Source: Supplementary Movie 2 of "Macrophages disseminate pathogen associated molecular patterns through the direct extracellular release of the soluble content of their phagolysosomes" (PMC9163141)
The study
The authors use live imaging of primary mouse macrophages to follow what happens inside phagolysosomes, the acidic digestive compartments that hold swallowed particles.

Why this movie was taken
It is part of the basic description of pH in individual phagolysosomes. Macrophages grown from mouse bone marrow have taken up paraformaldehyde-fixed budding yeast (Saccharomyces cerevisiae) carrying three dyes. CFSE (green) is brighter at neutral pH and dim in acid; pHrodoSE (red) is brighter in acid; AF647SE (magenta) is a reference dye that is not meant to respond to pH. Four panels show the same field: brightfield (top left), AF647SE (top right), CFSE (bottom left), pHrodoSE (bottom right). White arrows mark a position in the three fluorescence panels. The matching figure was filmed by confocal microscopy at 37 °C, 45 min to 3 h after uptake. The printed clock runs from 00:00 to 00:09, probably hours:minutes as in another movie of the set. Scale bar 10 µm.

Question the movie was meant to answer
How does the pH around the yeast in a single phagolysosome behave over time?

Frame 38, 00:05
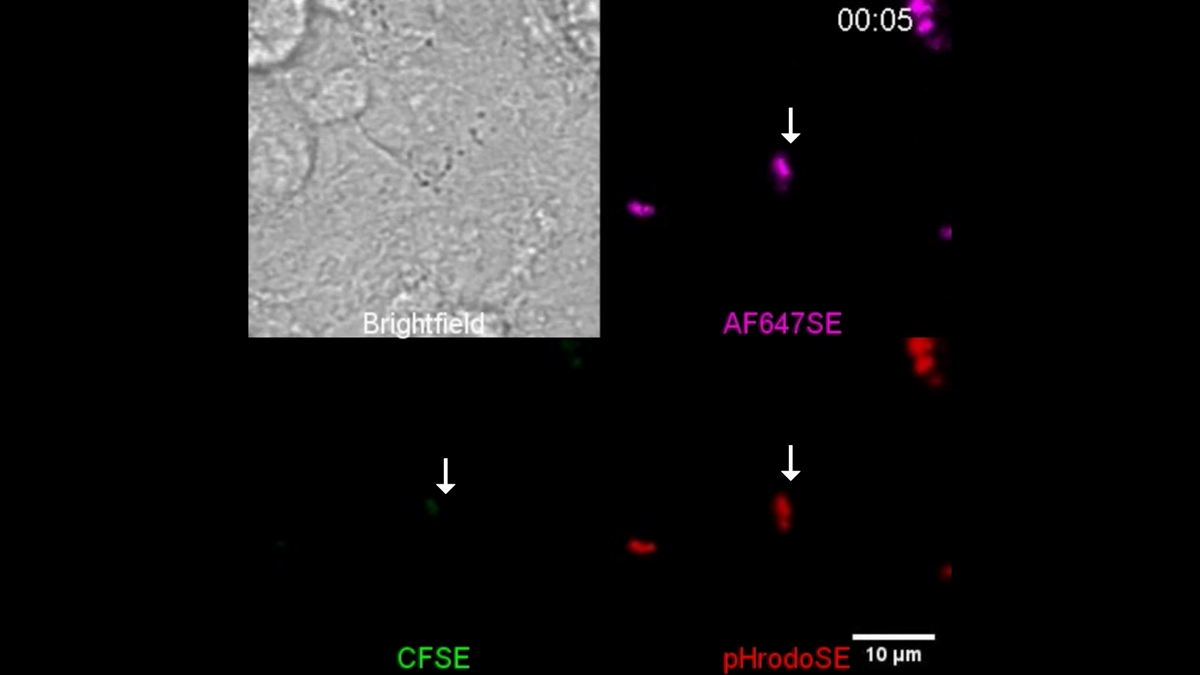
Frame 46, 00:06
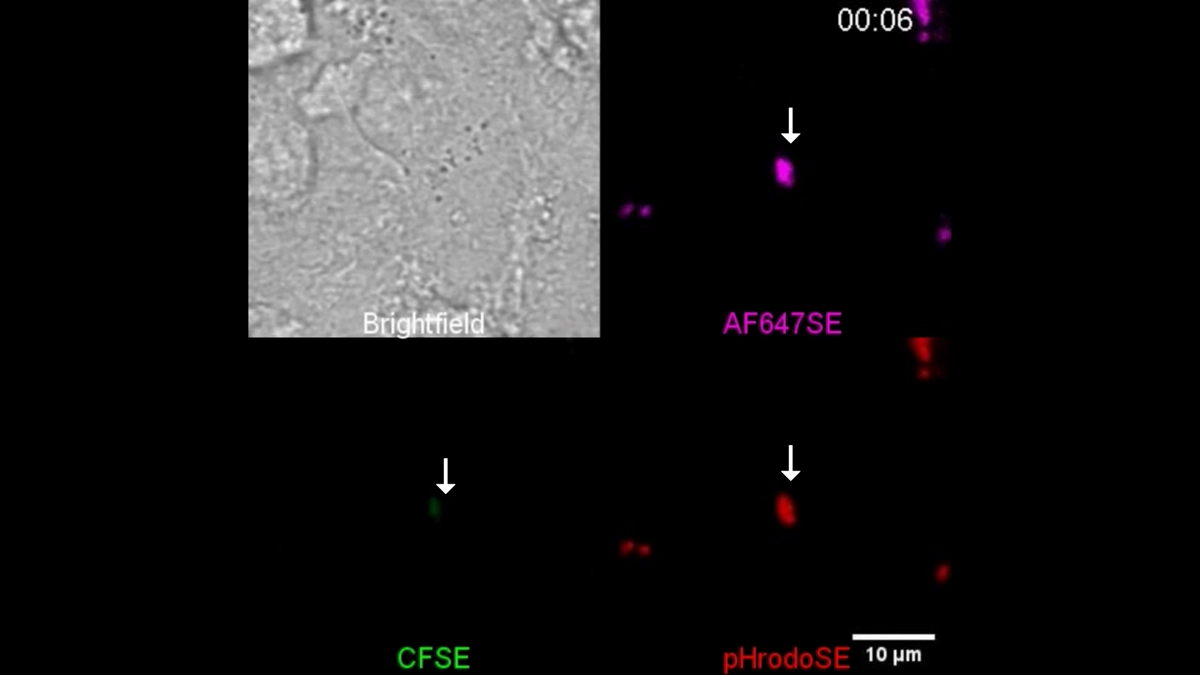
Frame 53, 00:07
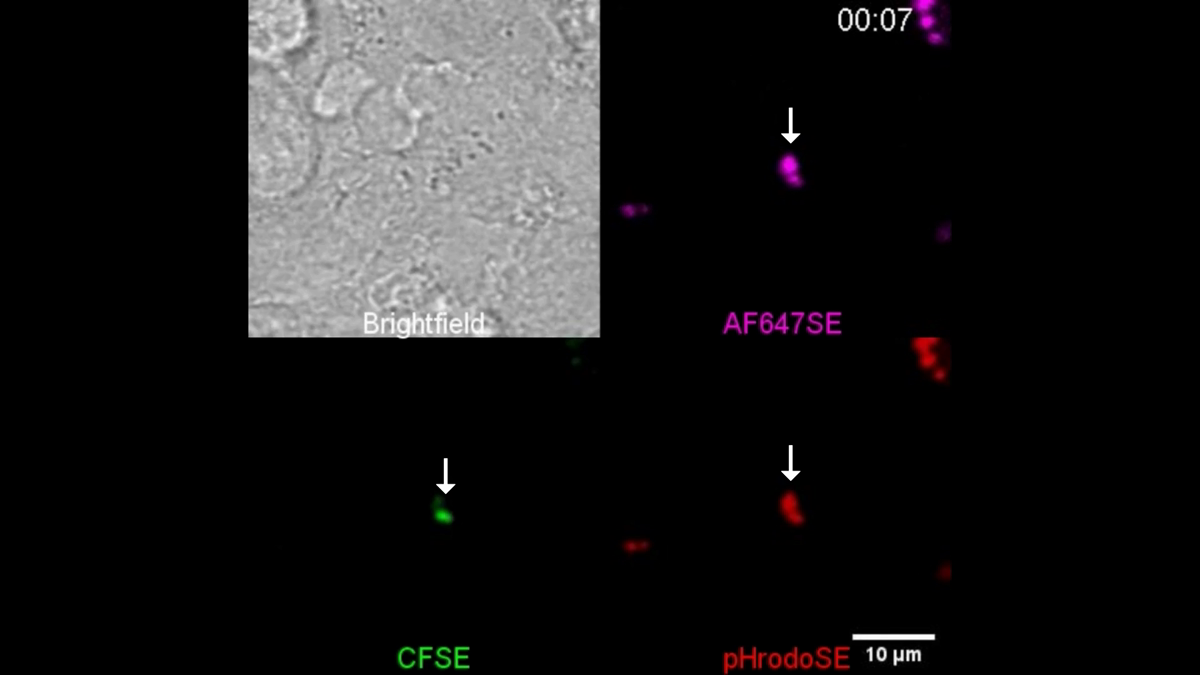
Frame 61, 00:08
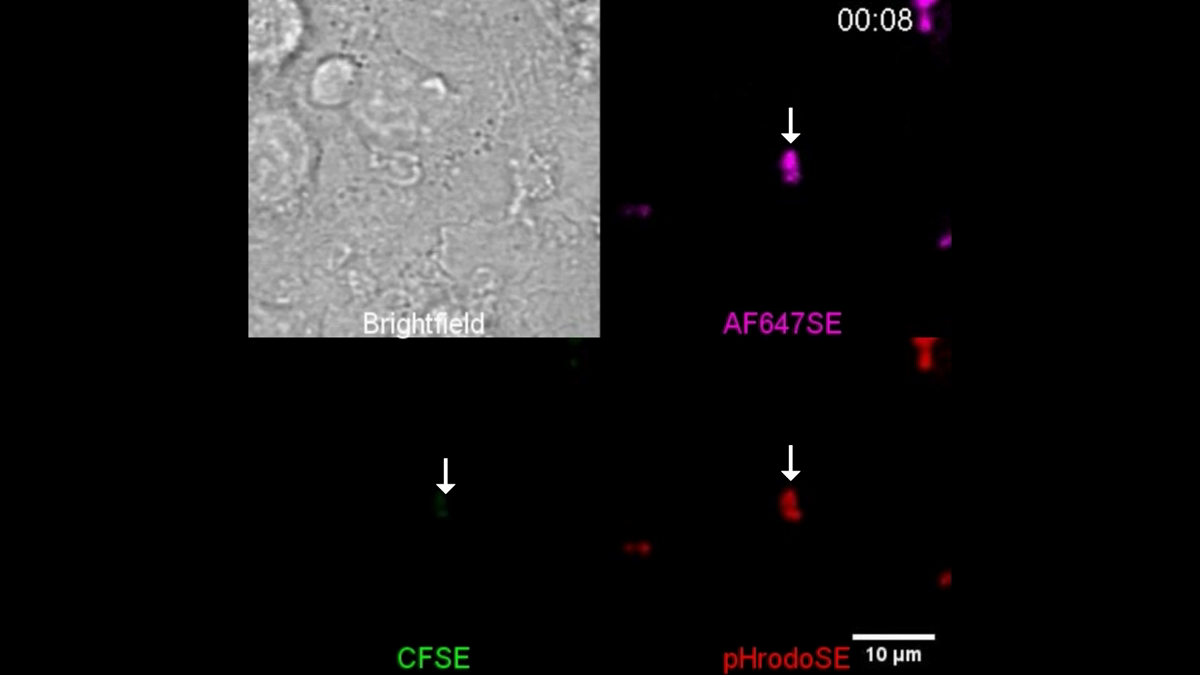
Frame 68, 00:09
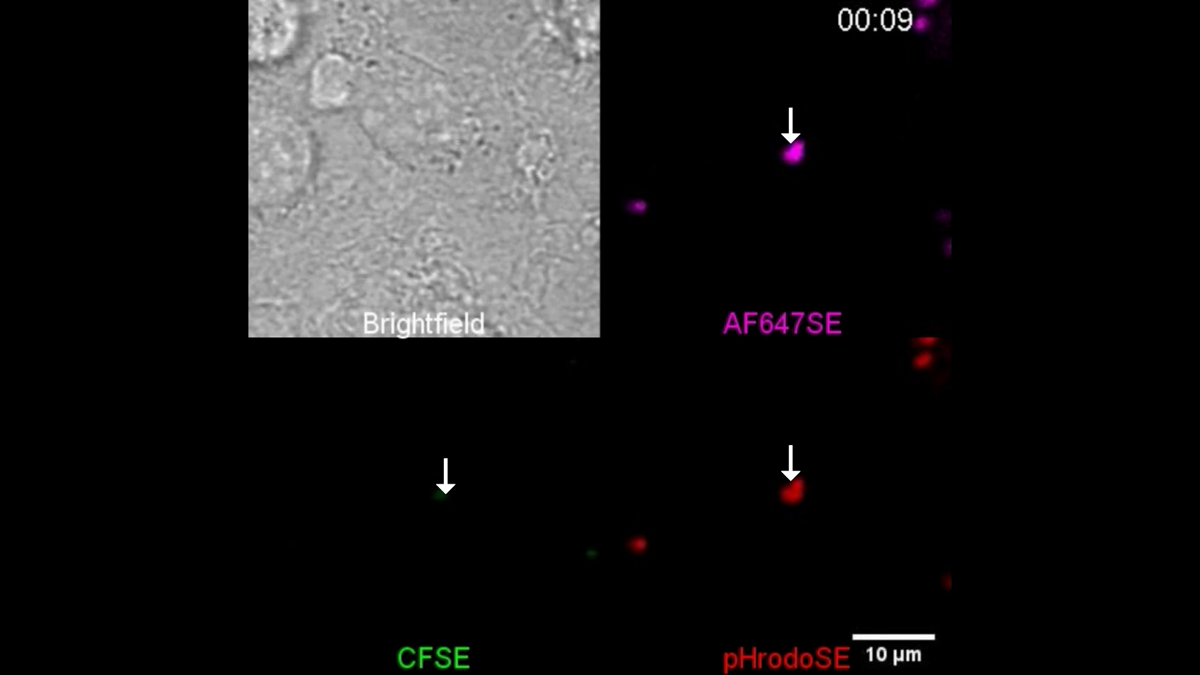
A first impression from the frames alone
The flash is confined to one of two touching lobes. Seen: at 00:07 the dimmer lobe is bright for CFSE while the main body, in contact with it, stays faint. Established: protons equilibrate across a shared micrometre-sized lumen far faster than a minute. Inference: the lobes may sit in two separately sealed compartments, for example after an unseen fission or in two tethered phagolysosomes, and only one lost acidity. Alternatively the yeast wall or a tight membrane wrap limits exchange, or the dyes are unevenly loaded. If real, the unit of pH control is smaller than the visible particle cluster.

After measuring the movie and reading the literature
One of two touching particles loses acid
In one filmed event, one of two swallowed particles lying against each other in a macrophage briefly showed a loss-of-acidity signal while the other did not, most simply because each sits in its own digestive compartment, although no membrane was imaged.

What cannot be tested comes first: no membrane or lumenal tracer was imaged, so two sealed compartments are an inference. The pHrodo fall that the caption describes is also absent from the flashing lobe (1.07 at the flash, 0.90 before, 1.01 after).

What is seen is clear. The marked object has two lobes with different colours throughout the usable time points: the upper body has more resting CFSE and less pHrodo relative to the reference dye. At 00:07, in one exposure shown as eight frames, the lower lobe's CFSE/AF647 ratio goes from at most 0.03 to 1.43, then to 0.11. The upper body, 1.9 µm away, is at 0.12, within its earlier range of 0.10-0.18. The flash matches the lower lobe's shape and lies within about 0.2 µm of it. That is one of one event.

The ordinary reading is two swallowed particles in two phagolysosomes side by side, one of which rose in pH. A fission just before the flash is unnecessary because the lobes differ from the first image, and poor dye loading of the silent body fits badly with its brighter resting CFSE. The bead movie gives a related picture with another readout: 4 of 4 discharges occur at different times, and one bead falls from 249 to 84 while its adjoining neighbour stays at 248. One bead there has an unexplained rebound, probably spill-over. In the S. aureus movie, one group flashes and a particle 1.3 µm away does not; but two adjacent cocci in that group flash together, so contact is compatible with sharing as well as with independence.

The paper already writes of neutralization in 'individual phagolysosomes' and prints the S. aureus pattern in Fig. 1a, without discussing neighbours. Autonomy of phagosomes within one cell is stated and measured in PMC9512794, and separate pH flashes per phagosome in PMC6134096. What remains new is small: one yeast event in which contact did not bring both lobes along.

The missing pHrodo fall limits the claim. The yeast plot that shows one is from a different field. A partial pH rise, or an event shorter than the delay between channel scans, could explain it; neither was tested, and complete neutralization is not shown by this movie. A membrane label showing one continuous lumen around both lobes during a flash would overturn the reading; a pH clamp lighting both lobes equally would strengthen it.

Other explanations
1. One shared lumen, upper particle unable to respond (shielded or little responsive CFSE): 9%. Against: it has more resting CFSE than the lower lobe. For: resting green that never changes could be shielded dye; needs a pH clamp. 2. Mother and bud, or one particle in one phagosome, divided by a wall or tight membrane wrap: 7%. For: the whole object is only about 3-5 µm long and cannot be picked out in brightfield. Against: different dye ratios; projected separation varies 12-18 px (rotation in depth could do this too). 3. Recent fission: 4%. Against: dye ratios differ from the first time point. 4. CFSE-bright passing object, or scan-order/detector artefact: 5%. For: one exposure, no pHrodo fall. Against: shape and position match, slight residual green a minute later (0.11). The missing pHrodo fall could reflect only a partial pH rise or an event shorter than the delay between channel scans; both untested.

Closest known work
Nearest: PMC9163141 (source, opened): the same transient neutralization in individual phagolysosomes; touching neighbours not discussed. PMC9512794 (opened): each phagosome matures autonomously even within one cell, with measured differences in acidification rate; not transient flashes or touching pairs. PMC6134096 (opened): pH flashes traced separately for each phagosome holding growing Candida, attributed to membrane tears; touching pairs not in the passages read. PMC2535564 (opened): Cryptococcus phagosomes can fuse into one giant phagosome, rarely seen with beads, so both arrangements occur. PMC9538179 (opened): nothing relevant found. Left as new: only the explicit remark, from one event, that contact does not force neighbours to flash together.

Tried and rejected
Duplicate frames: true, the flash is one exposure. Clipping: rejected. Misplaced panels: lobe centres agree within about 0.2 µm; a second check on the top-right object failed because the panel edge cuts it. Movie 1 pHrodo check: inconclusive, red is 136 in the flashing group against 188-204 in what seem the same cocci later, but AF647 is lower as well (67 against 93-105), and crowding prevents sure identity. Movie 1 ratios were disturbed by imperfect panel alignment: two other particles read high CFSE/AF647 (1.36 and 0.81) where AF647 was under-read, with faint absolute green of 38 and 23 against 130. The pHrodo method does detect a fall in Movie 3 beads (194->125), a different particle and dye set, so it is only a partial control. Six searches found no paper on touching pairs flashing separately.

